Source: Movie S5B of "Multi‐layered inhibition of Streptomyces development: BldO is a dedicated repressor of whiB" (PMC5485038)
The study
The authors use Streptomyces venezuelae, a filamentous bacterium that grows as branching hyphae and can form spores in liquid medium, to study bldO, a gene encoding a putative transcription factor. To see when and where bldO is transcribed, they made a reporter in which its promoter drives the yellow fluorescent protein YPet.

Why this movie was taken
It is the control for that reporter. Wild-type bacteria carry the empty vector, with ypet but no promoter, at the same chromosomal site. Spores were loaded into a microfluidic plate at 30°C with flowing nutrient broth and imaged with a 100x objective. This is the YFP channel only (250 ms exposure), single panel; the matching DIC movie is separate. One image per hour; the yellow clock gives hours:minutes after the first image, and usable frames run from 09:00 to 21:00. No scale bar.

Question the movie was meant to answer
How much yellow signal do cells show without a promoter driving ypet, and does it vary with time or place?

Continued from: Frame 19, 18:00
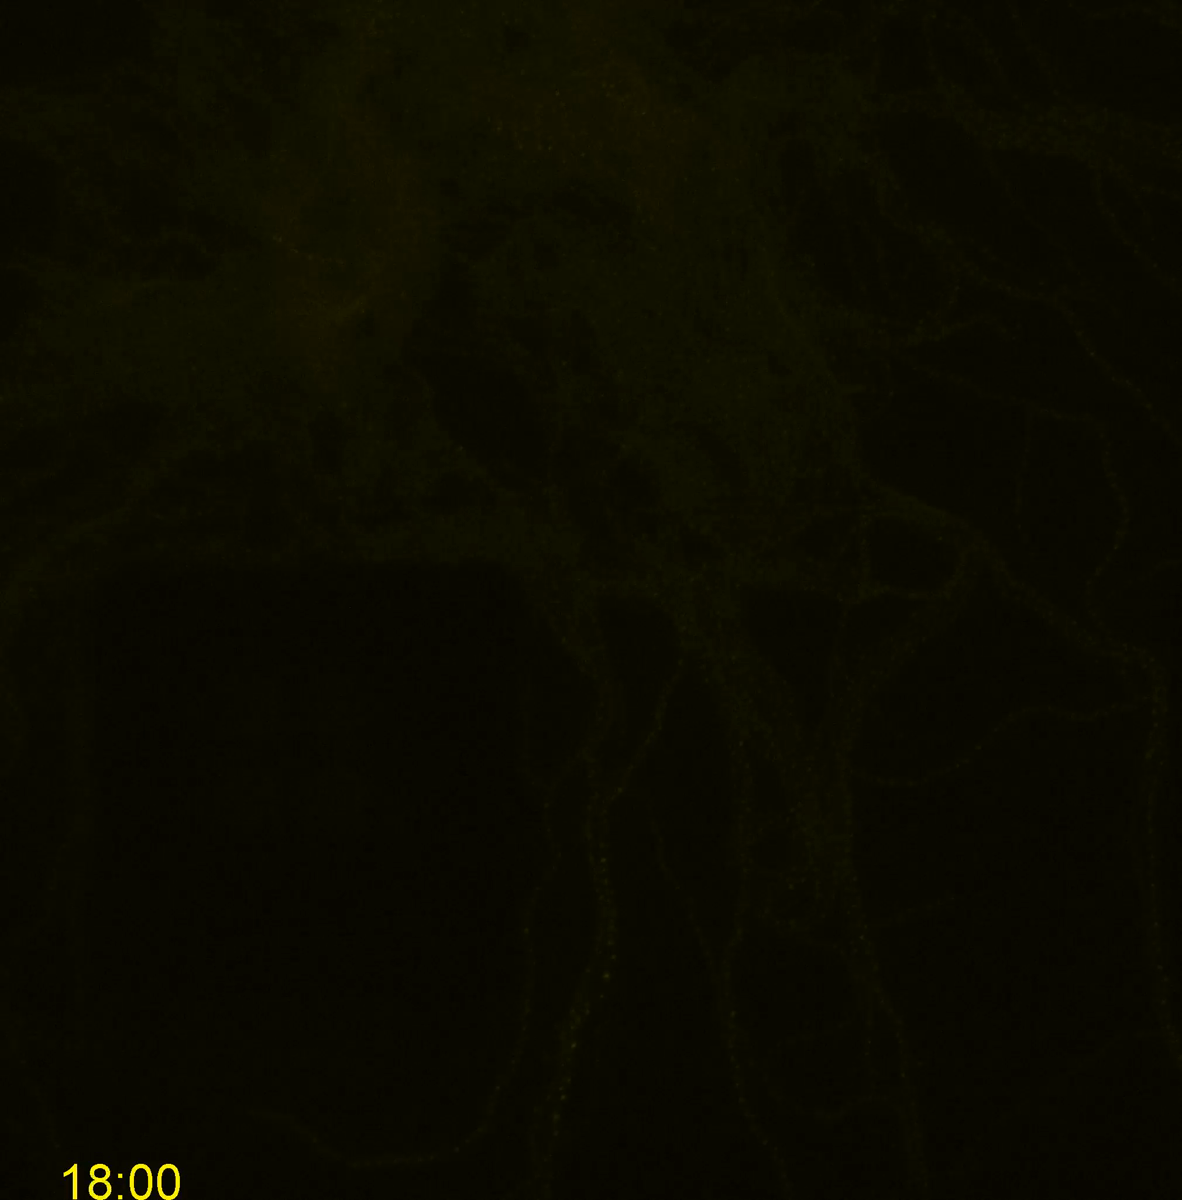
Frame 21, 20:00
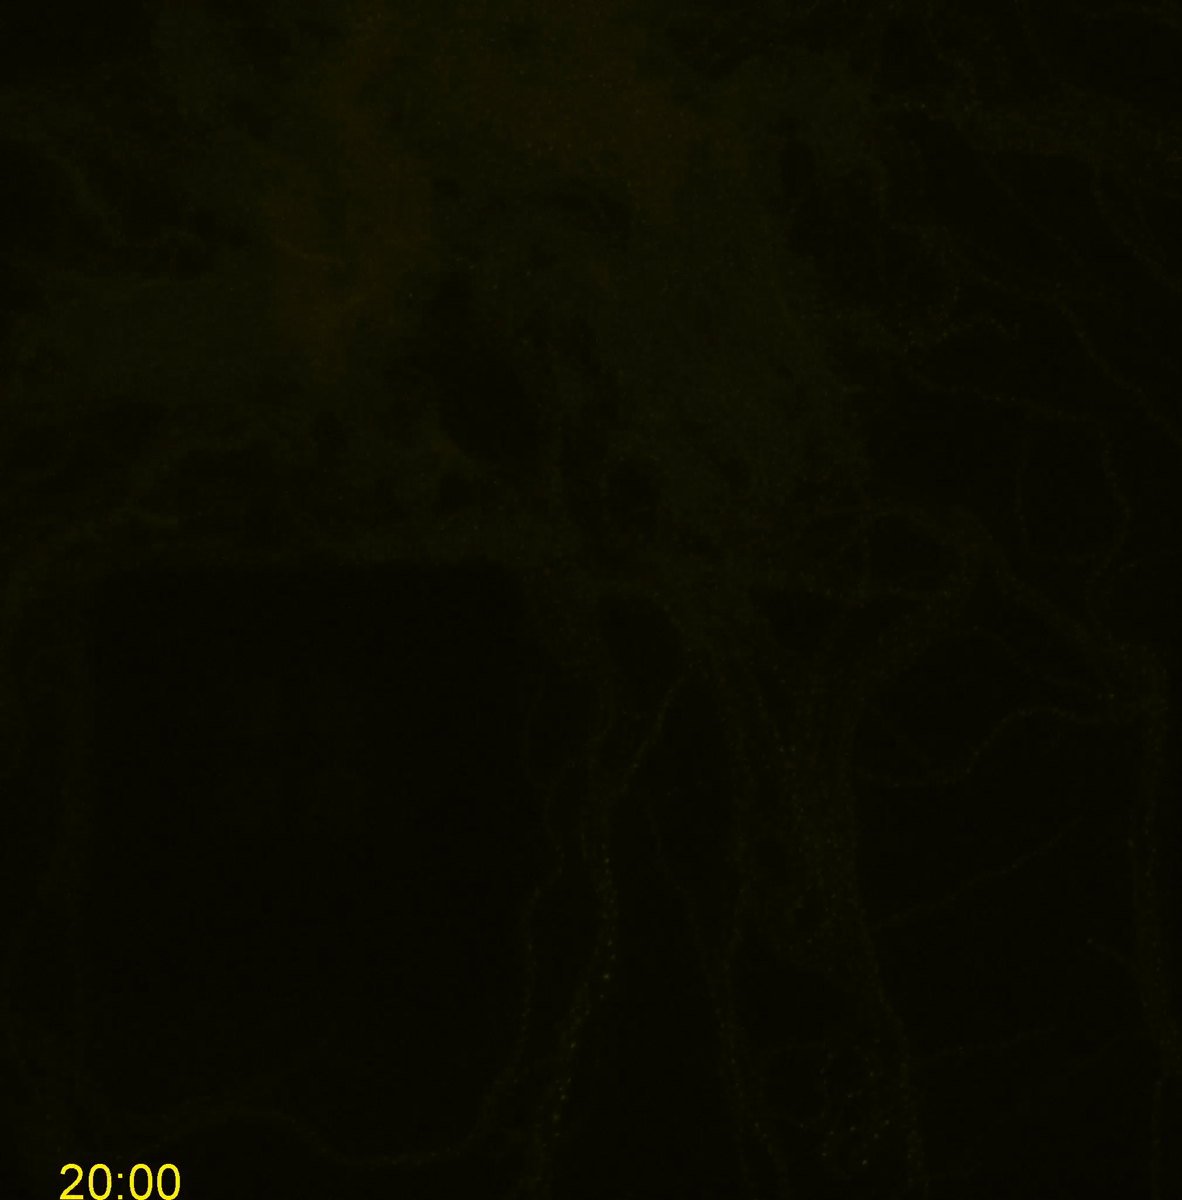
The colony keeps elongating single branches while established tracks gather more hyphae, and the spore clusters behind persist in DIC. One faint side filament on the descending bundle lengthens in both hours into the open space, confirming a growing tip and strengthening its reading as a branch. The hypha below the pillar crosses the open medium by 19:00 to reach hyphae that have come down the other side, and by 20:00 newcomers from that side grow back along it. The outermost track, which follows the wall of a second pillar, broadens as new hyphae run alongside older ones. In the mat, the remaining gap narrows only slightly and the haze does not clearly rise, so crowding may be approaching a limit there.

The row of specks on one descending track persists through both hours, although compression copies unchanged areas between images and makes exact persistence weaker evidence. By 20:00 a second cluster appears near another track, in a coil of hyphae that DIC shows formed within the last two hours. Such young, smooth hyphae make ageing or spore formation unlikely there and favour autofluorescent granules. Spore chains at the mat's outer flank are only faintly beaded and close to background. Promoterless ypet still shows no general activation.

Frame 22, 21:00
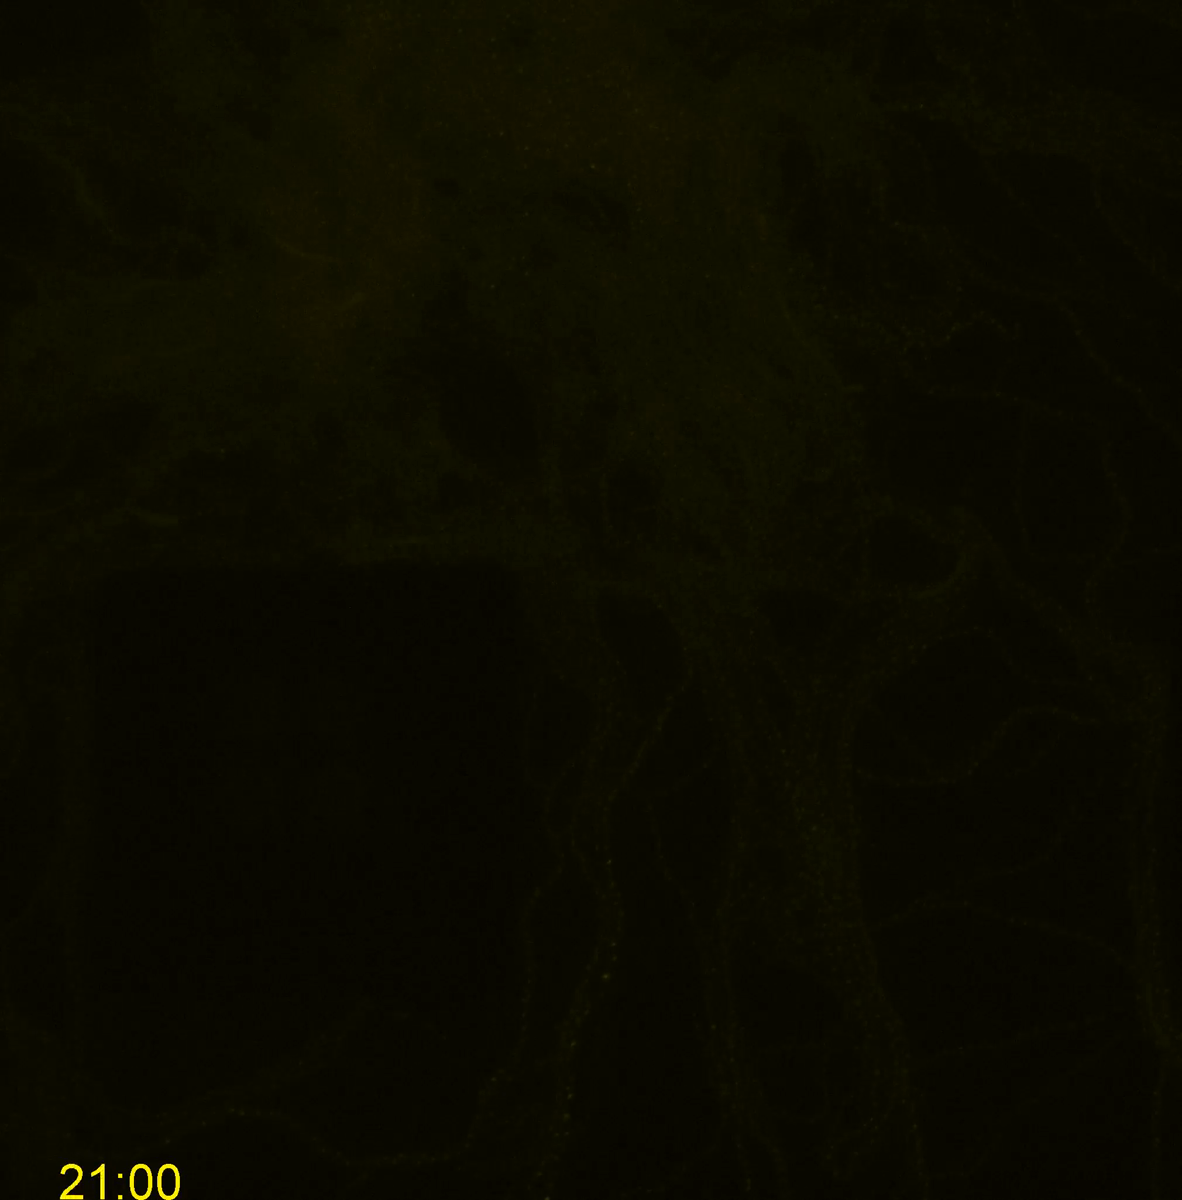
The colony is still adding vegetative mycelium at its margin beside the older, sporulated centre. Branches link the established tracks further: a filament that projected from the outermost track with a free end at 20:00 now reaches the descending bundle's own side branches, so it grew most of the way inward. The descending bundle also fills in as hyphae accumulate. The filaments rising beneath the pillar come from the far side; they leave the older hypha and approach the pillar's lower edge. DIC shows the foremost meeting that edge, bending, and turning away. No hypha enters the pillar, and this tip appears deflected on contact with its wall.

In the mat, the main gap persists and the haze barely changes. The specks on one descending track remain, while the second cluster has faded as its coil of young hyphae shifted, probably through displacement or focus. DIC shows spores in several parts of the mat and a chain at its outer flank, yet these places are no brighter than dense mycelium, and the exposed chain stays only a little above neighbouring single hyphae. Through 21 hours, promoterless ypet shows no general activation, in growing hyphae or in spores: background is very low and varies mainly with hyphal crowding.

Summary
Streptomyces venezuelae grows by extending hyphae at their tips and adding branches, so each new branch becomes another growing point. At 09:00 the colony was already a sparse, branched tangle. By 13:00 its centre had packed into a mat while hyphae explored the medium below. By 17:00 several leading hyphae had run out of view, and others had bent around a solid chamber pillar. From 18:00 to 21:00 side branches linked established tracks, which thickened as more hyphae joined them. The mat kept some gaps, and its haze levelled off. Growth at the margin stayed vegetative, but the matched DIC movie shows that the centre did not: a few hyphae had divided into short compartments by 13:00, rounded spores followed by 14:00 to 15:00, and spore chains reached the mat's outer flank by 17:00. This channel reports none of that change, because ypet has no promoter and shows only background: natural fluorescence, plus any read-through transcription.

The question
The movie, read with its DIC partner, largely answers it. Without a promoter, ypet gives very little signal. Single hyphae are about 2 display levels above the medium at 09:00 to 11:00 and 2 to 4 at 21:00; one old marginal segment stays near 3 from 13:00 to 21:00. The mat rises from about 2 to 10 above the medium, mostly by 18:00, as hyphae pile up, and a small rise per cell there cannot be excluded. The step at 18:00 coincides with crisper images, so focus or compression probably adds to it. Sporulation brings no comparable rise: spore-rich parts of the mat are no brighter than unsporulated ones. In the bldO-promoter movie, taken at the same exposure, the brightest hyphae lie roughly seven times further above the medium by 21:00, if both movies use one display scale. A strain lacking ypet would still be needed to separate autofluorescence from read-through.

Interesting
1. Specks stand out on one descending track from 18:00 to 21:00, and short bright streaks lie in a whorl of the mat from 15:00. DIC shows no spores at either place, and a transient second cluster lay in newly grown hyphae. Wild-type cells have spotty yellow autofluorescence of unknown source (PMC12282290), so granules are likely for the specks, and stacked hyphae are possible for the streaks. Imaging a strain lacking ypet, with spectra and optical sections, would test both.

2. Sporulation begins in the crowded centre while marginal tips keep growing for at least eight hours. Local nutrient depletion, age or signals from neighbours could decide which hyphae switch; the pattern is clear in DIC, its cause a guess. Changing flow or nutrient level while following an FtsZ reporter would separate these.

3. Hyphae follow pillar sides and existing tracks, and at 21:00 one tip bends away where it meets the pillar's lower edge. Yet another hypha turned below the pillar well clear of its wall. Contact guidance is likely in some cases but does not explain every turn. Tracking DivIVA-labelled tips around obstacles of different shapes, with flow direction varied, would test it.

